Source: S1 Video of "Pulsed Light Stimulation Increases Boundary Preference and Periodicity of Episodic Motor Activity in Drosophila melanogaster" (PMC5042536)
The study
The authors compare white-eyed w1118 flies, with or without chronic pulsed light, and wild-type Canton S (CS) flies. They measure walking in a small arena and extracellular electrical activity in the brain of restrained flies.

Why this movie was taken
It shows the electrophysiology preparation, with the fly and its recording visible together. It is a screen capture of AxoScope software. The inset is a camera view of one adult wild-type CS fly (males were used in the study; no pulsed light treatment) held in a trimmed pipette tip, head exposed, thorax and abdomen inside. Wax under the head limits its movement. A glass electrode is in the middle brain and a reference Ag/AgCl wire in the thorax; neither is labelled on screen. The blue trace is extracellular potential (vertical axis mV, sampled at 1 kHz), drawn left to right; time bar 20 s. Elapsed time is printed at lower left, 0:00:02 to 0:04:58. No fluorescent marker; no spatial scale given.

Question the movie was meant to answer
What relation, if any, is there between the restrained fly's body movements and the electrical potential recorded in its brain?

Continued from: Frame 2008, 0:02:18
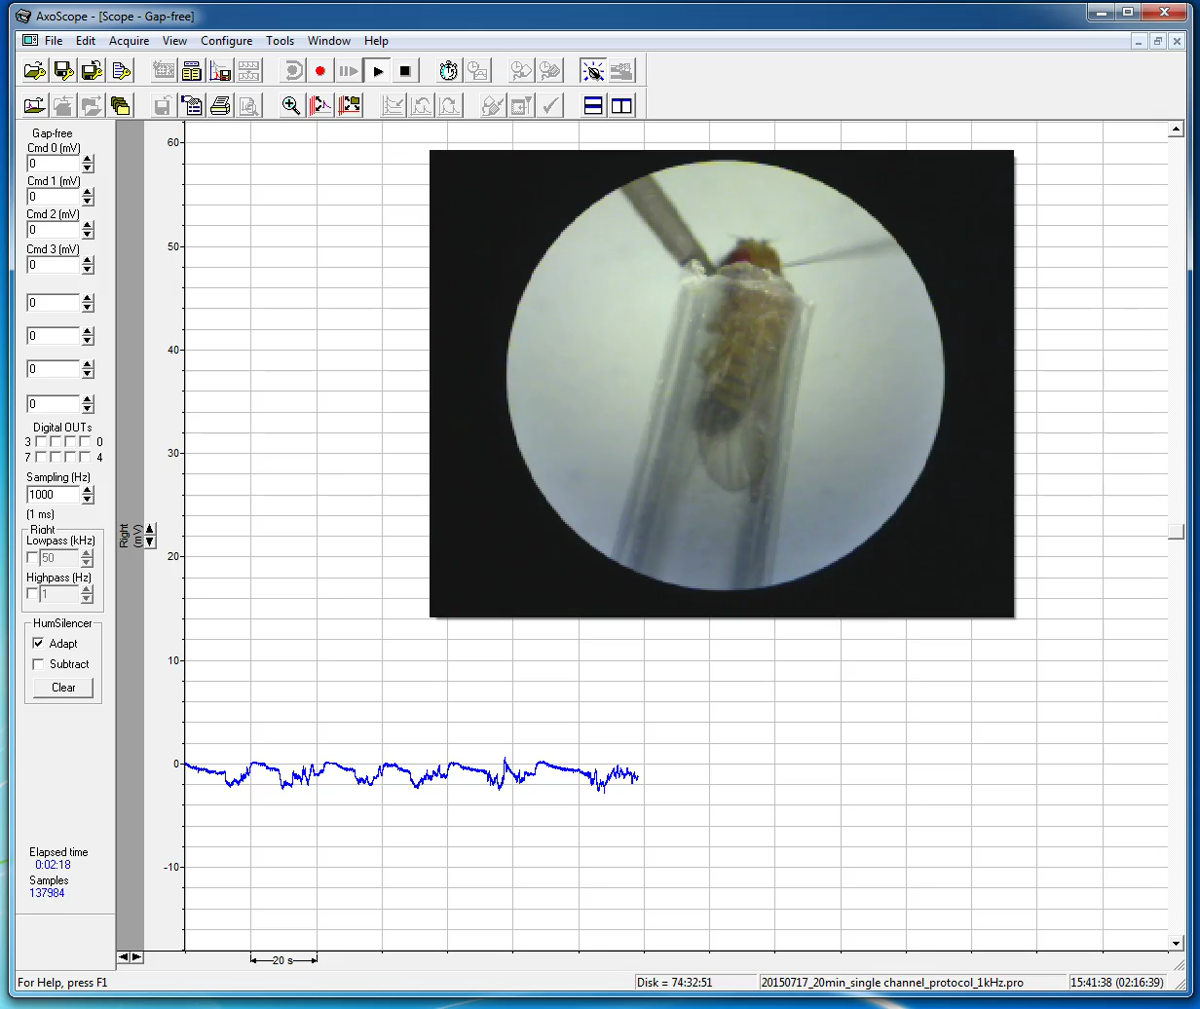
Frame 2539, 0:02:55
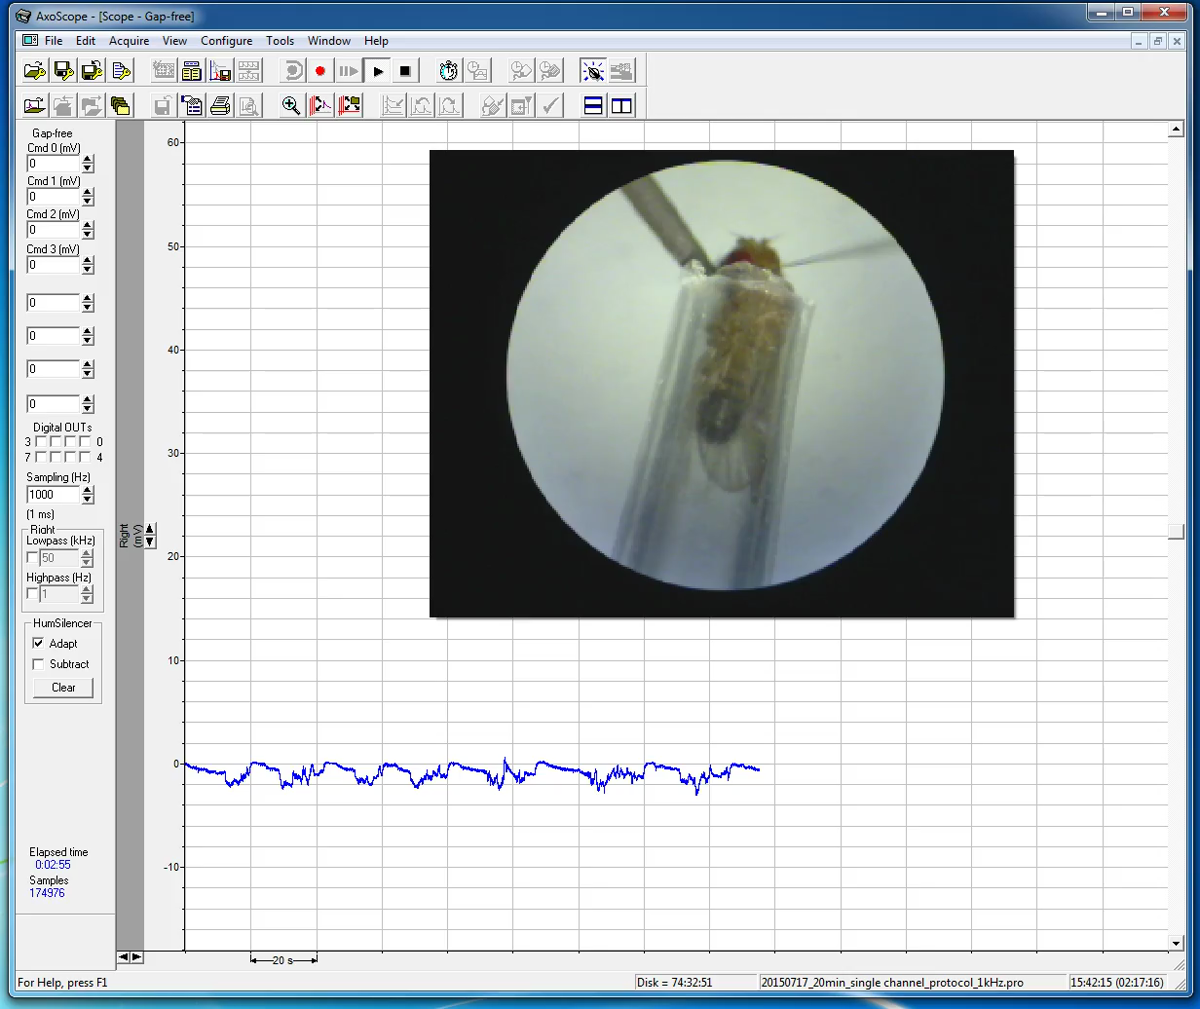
The fly ends its sixth active episode, rests, and runs through a vigorous seventh. From 138.5 to 140 s it holds its abdomen bent and short without moving, and the potential stays near −1.2 mV; the abdomen then relaxes and lengthens in the same view as the potential jumps back to 0. The negative state can therefore accompany a held, probably contracted, abdomen as well as movement. From 141 to 151 s the fly is still while the trace sags gently.

The potential drops near 151 s and movement starts in the same view. The abdomen straightens within a second, then shifts and bends until about 167 s with short pauses, and the antennae move near 156, 159 and 165 s while the head capsule stays fixed. The trace reaches about −3 mV at 156 s, the deepest so far, though the movement then is no larger than elsewhere in the bout. Depth therefore probably does not track how far the abdomen moves; stronger drive against the tube or electrode tugging could deepen it. Near 163 s the abdomen is again held short and still at about −1.1 mV. From 168 to 175 s the fly rests and a new smooth sag begins. The order of onset remains unresolved.

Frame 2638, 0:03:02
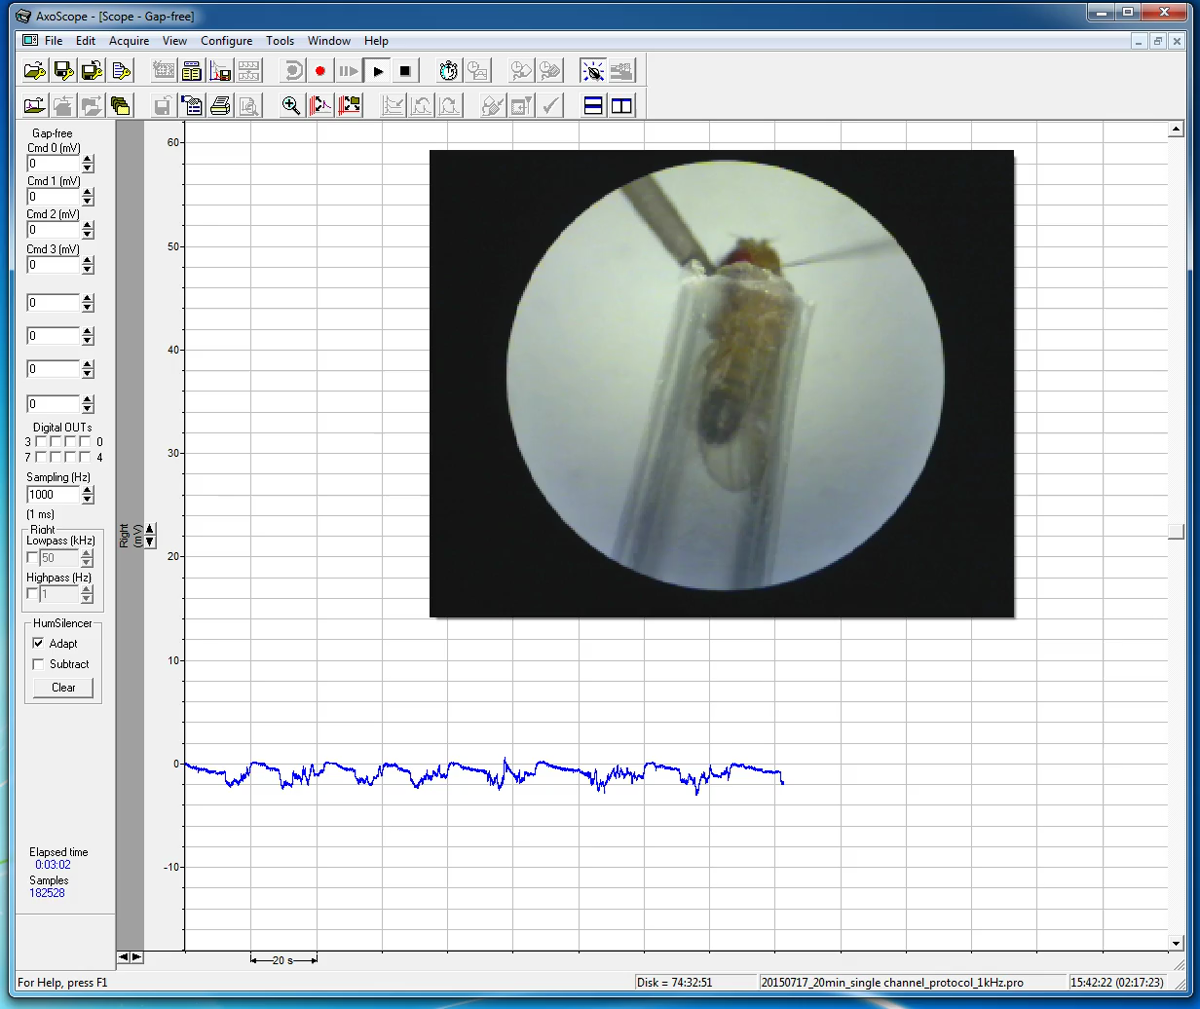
The fly stays at rest for about six more seconds, then abruptly starts its eighth electrical episode. From 175 to about 181.5 s the abdomen, wings and head hold their posture while the potential sags smoothly from about −0.5 to −0.8 mV. Within the next second it falls to about −2 mV. Movement begins in the same view, but it is small: the leg outline at the flank changes and the abdomen shifts slightly, far less than at the 52 or 93 s drops.

A steep fall with so little visible displacement makes a tug by a large abdominal swing an unlikely cause. Neural activity switching state just before vigorous movement would fit, but so would leg effort or isometric thoracic muscle contraction, so this does not establish that the brain leads.

The last three drops came about 27–32 s apart, against 16–24 s earlier, because both the rests and the active episodes between them have been longer. Fatigue or adaptation to restraint could slow the cycle, though longer active bouts do not suggest a weaker drive to struggle, and eight episodes are few for calling a trend.

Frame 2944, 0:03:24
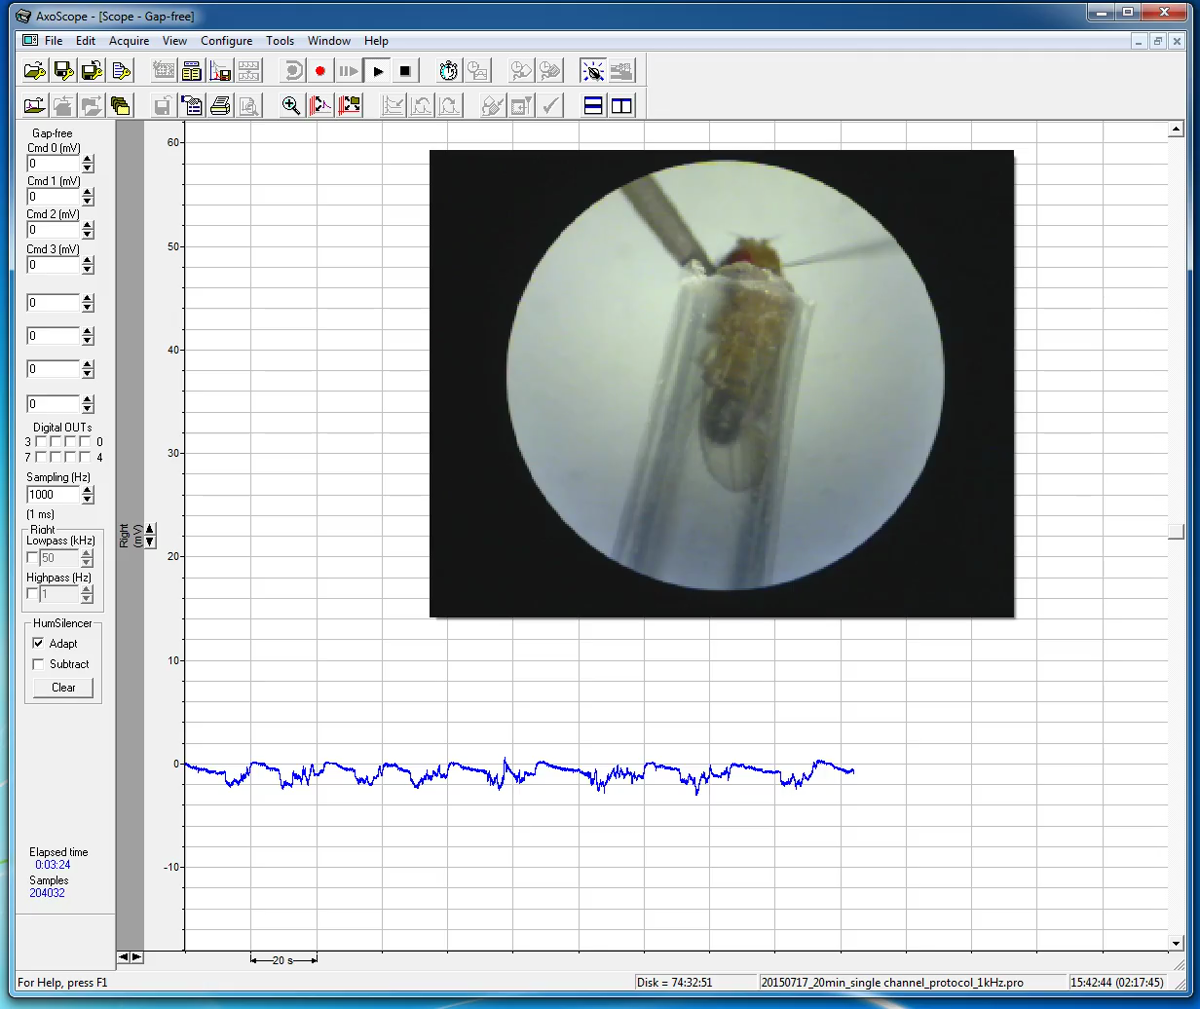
The fly completes its eighth active episode in about 10 s and returns to rest. From 182 to about 189 s the potential stays jagged, mostly between −1 and −2 mV, and the body moves almost without a break: the abdomen is straightened by 184 s, its legs shift at the flank, and it shortens and swings toward the tube wall by 190 s, with the antennae moving near 187 and 190 s. For about a second it then holds this short posture, still, at about −1.3 to −0.9 mV. By 192–193 s the abdomen relaxes and lengthens, leaving a probable leg loop at the flank, as the potential climbs to about 0. Abdomen, wings and leg then hold still through 204 s as the trace flattens and sags smoothly to about −0.7 mV.

Motor activity that ends with a held contraction and then release would give this sequence in both body and trace, whether the currents come from brain or muscle.

The fly rests in a different leg and abdominal posture from the one before the episode, yet the potential returns to the same level. This weakens static body position as the source of the signal, though not transient tugging or muscle currents.

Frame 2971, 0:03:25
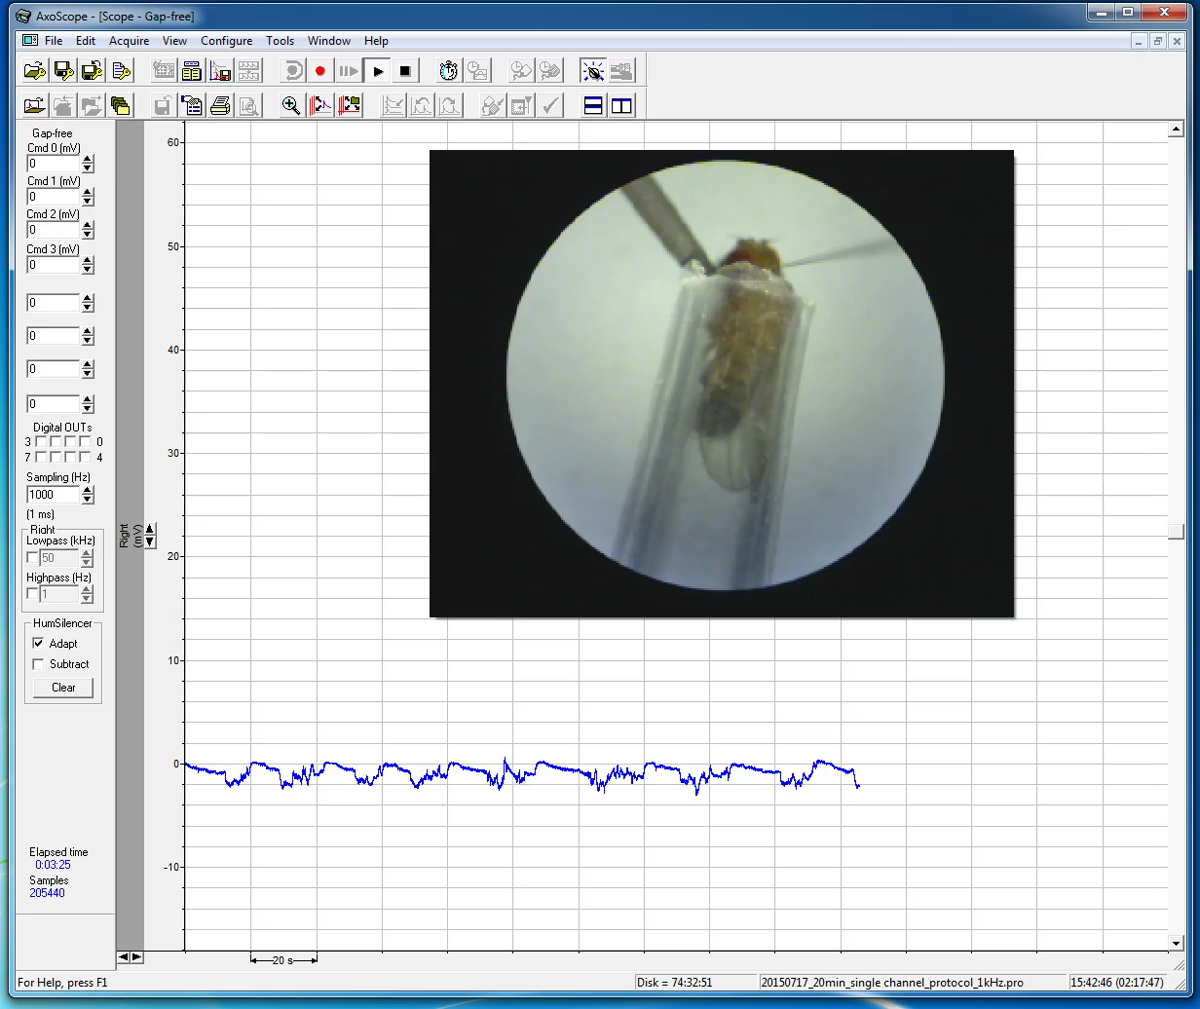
The fly begins its ninth active episode, and the fall in potential accompanies only small movement before the large abdominal swing follows. Within the first half-second (512 samples) the potential drops from about −0.7 to −1.6 mV, while the abdomen and probable leg loop shift slightly. In the next half-second it reaches about −2 mV and the abdomen swings toward the tube wall, exposing its bands, and the leg outline at the flank changes. The new posture then largely holds, with the potential near −2 mV and the head fixed.

This order fits motor drive building from a first small leg and abdominal effort to a full swing, with the potential tracking its start. It also makes a tug from the large swing an unlikely trigger. Because some movement is already visible with the fall, it does not show that the brain signal came first; thoracic muscle currents or a lag between camera and trace could also explain it.

This drop comes only about 22 s after the last, which weakens my suggestion that fatigue or adaptation was steadily slowing the cycle.

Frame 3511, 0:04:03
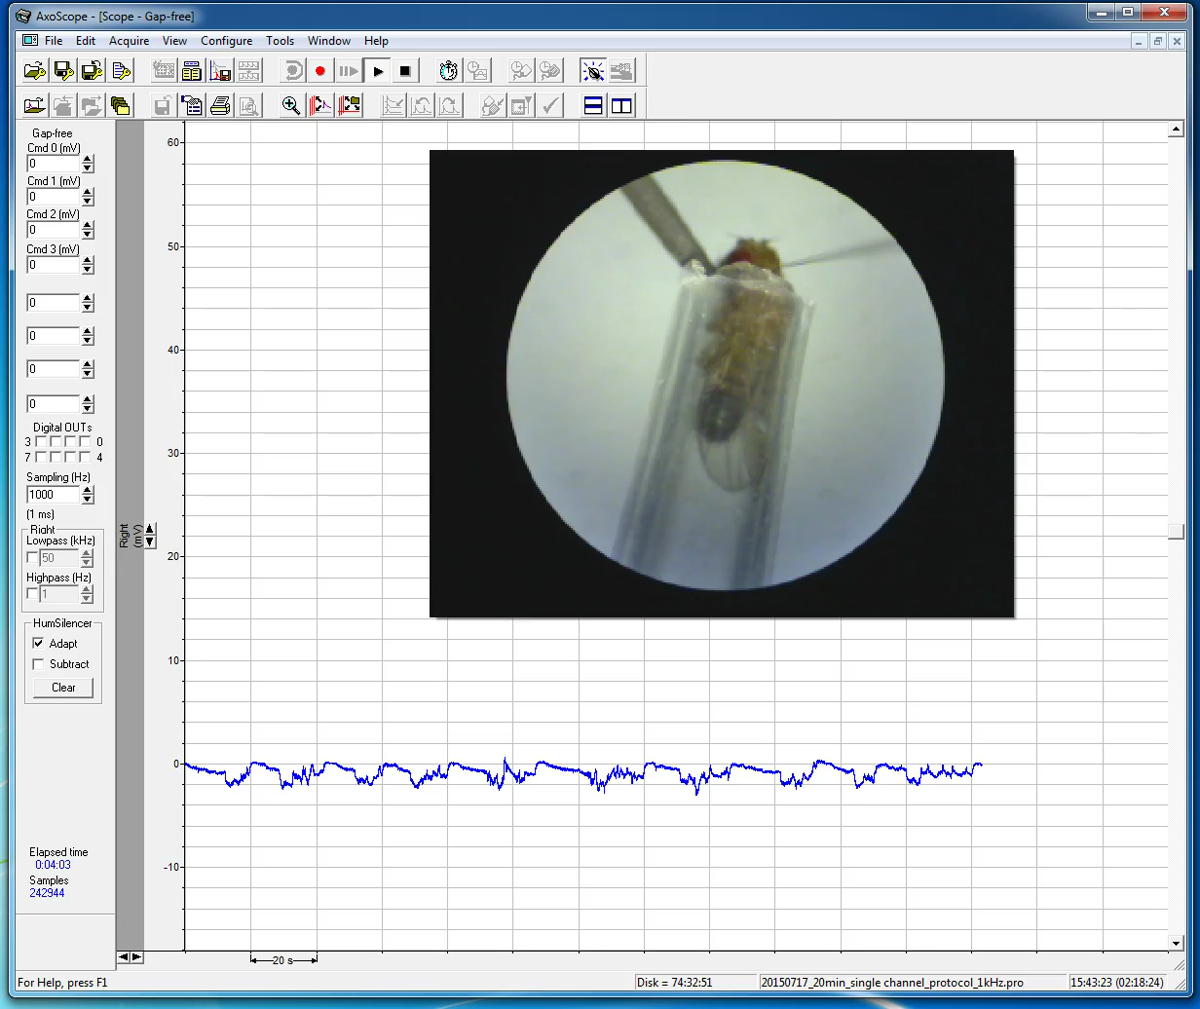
The fly completes a short ninth active episode, rests, then enters a longer, shallower tenth. After holding its bent abdomen near 206 s at about −1.9 mV, it moves again, antennae included, until the potential returns to just below 0 at about 211–212 s. From 212 to 220 s it keeps one posture as the trace sags to about −0.5 mV.

The potential drops again near 220 s and movement starts in the same view. The abdomen shifts, bends toward the tube wall, and at 223–224 s is held there with no visible movement while the potential lies near −1.8 mV. At about 224.6 s it straightens abruptly, the antennae move and the potential jumps to about −1 mV. Abdomen and legs then keep moving, with several bends and straightenings, until about 236 s, pause in a short bent posture, and make small shifts until the trace returns to 0 near 241 s.

The brief upward deflections around 227, 231 and 234 s come while the body is moving, so they are not simply pauses; changes in which neurons or muscles are driven, or electrode movement, could make them. The episodes lasted about 8 and 20 s, with drops 16 s apart, so my fatigue suggestion now has little support. Arousal or sensory feedback may vary how long the active state lasts.

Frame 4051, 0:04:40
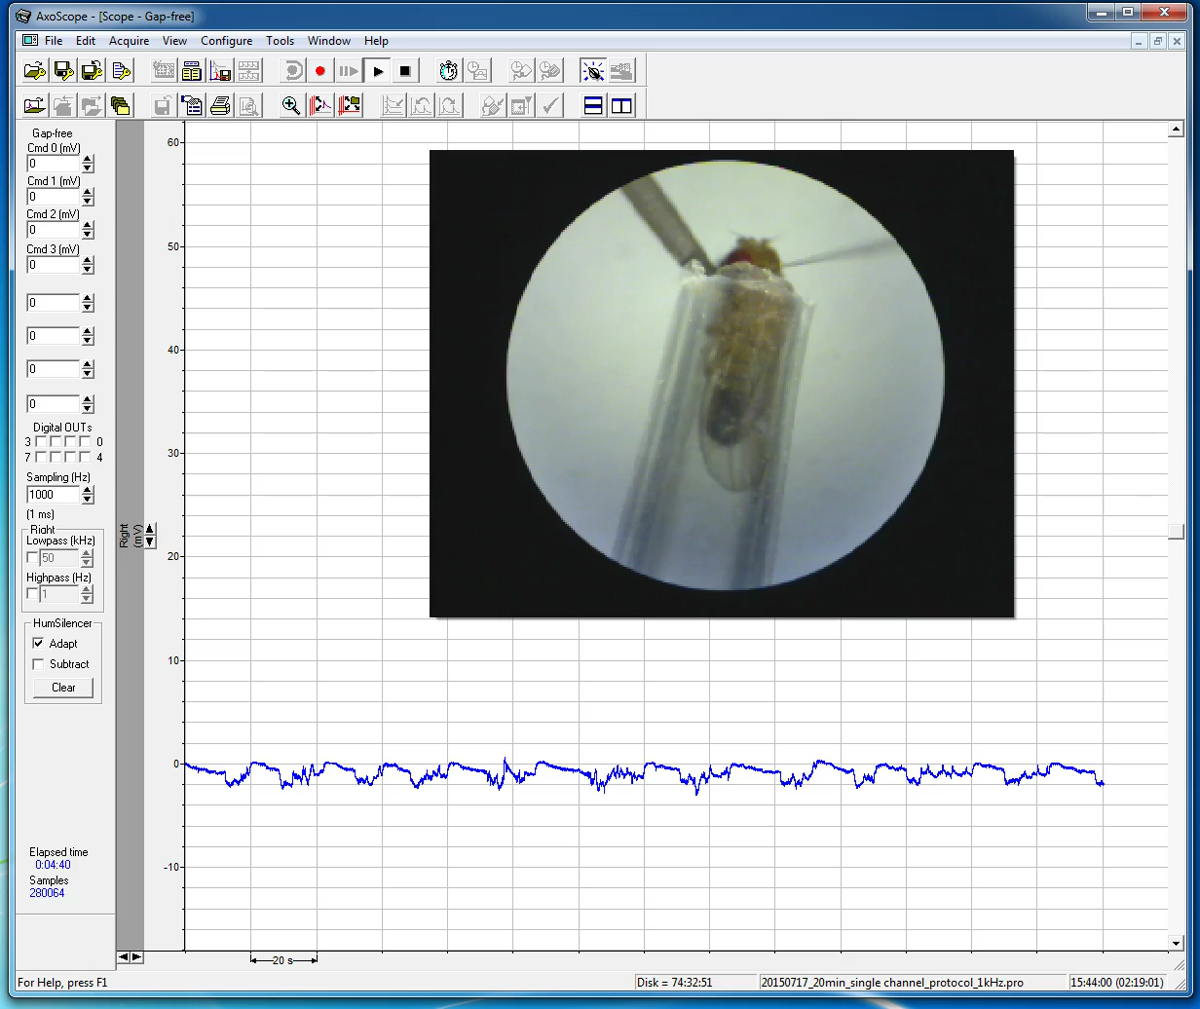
The fly rests, runs through an eleventh active episode, rests again and enters a twelfth. From 243 to 250 s the abdomen holds its bent posture while the potential sags smoothly from 0 to about −0.5 mV. Near 250 s it falls to about −1.5 to −2 mV and movement starts almost together: the abdomen straightens, bends sharply toward the tube wall at 254 s and straightens at 255 s as the antennae move, with shifts continuing to about 259 s. From 260 to 264 s the fly is nearly motionless with a slightly shortened abdomen, yet the potential stays between about −0.6 and −1 mV. It returns to 0 at about 264–265 s as the abdomen lengthens a little, and both stay quiet while a new sag develops.

Near 278 s the potential dips to about −1 mV with the body still unchanged, and movement follows in the next view. By 280 s the abdomen has lengthened and straightened at about −2 mV; the head capsule stays fixed.

Here the electrical state outlasts large movement by several seconds, so it is not just a read-out of displacement. Sustained muscle tone, or brain activity that has not yet settled, could maintain it. The repeated return to 0 suggests a stable preparation whose circuits, or muscles, keep switching between rest and struggle.

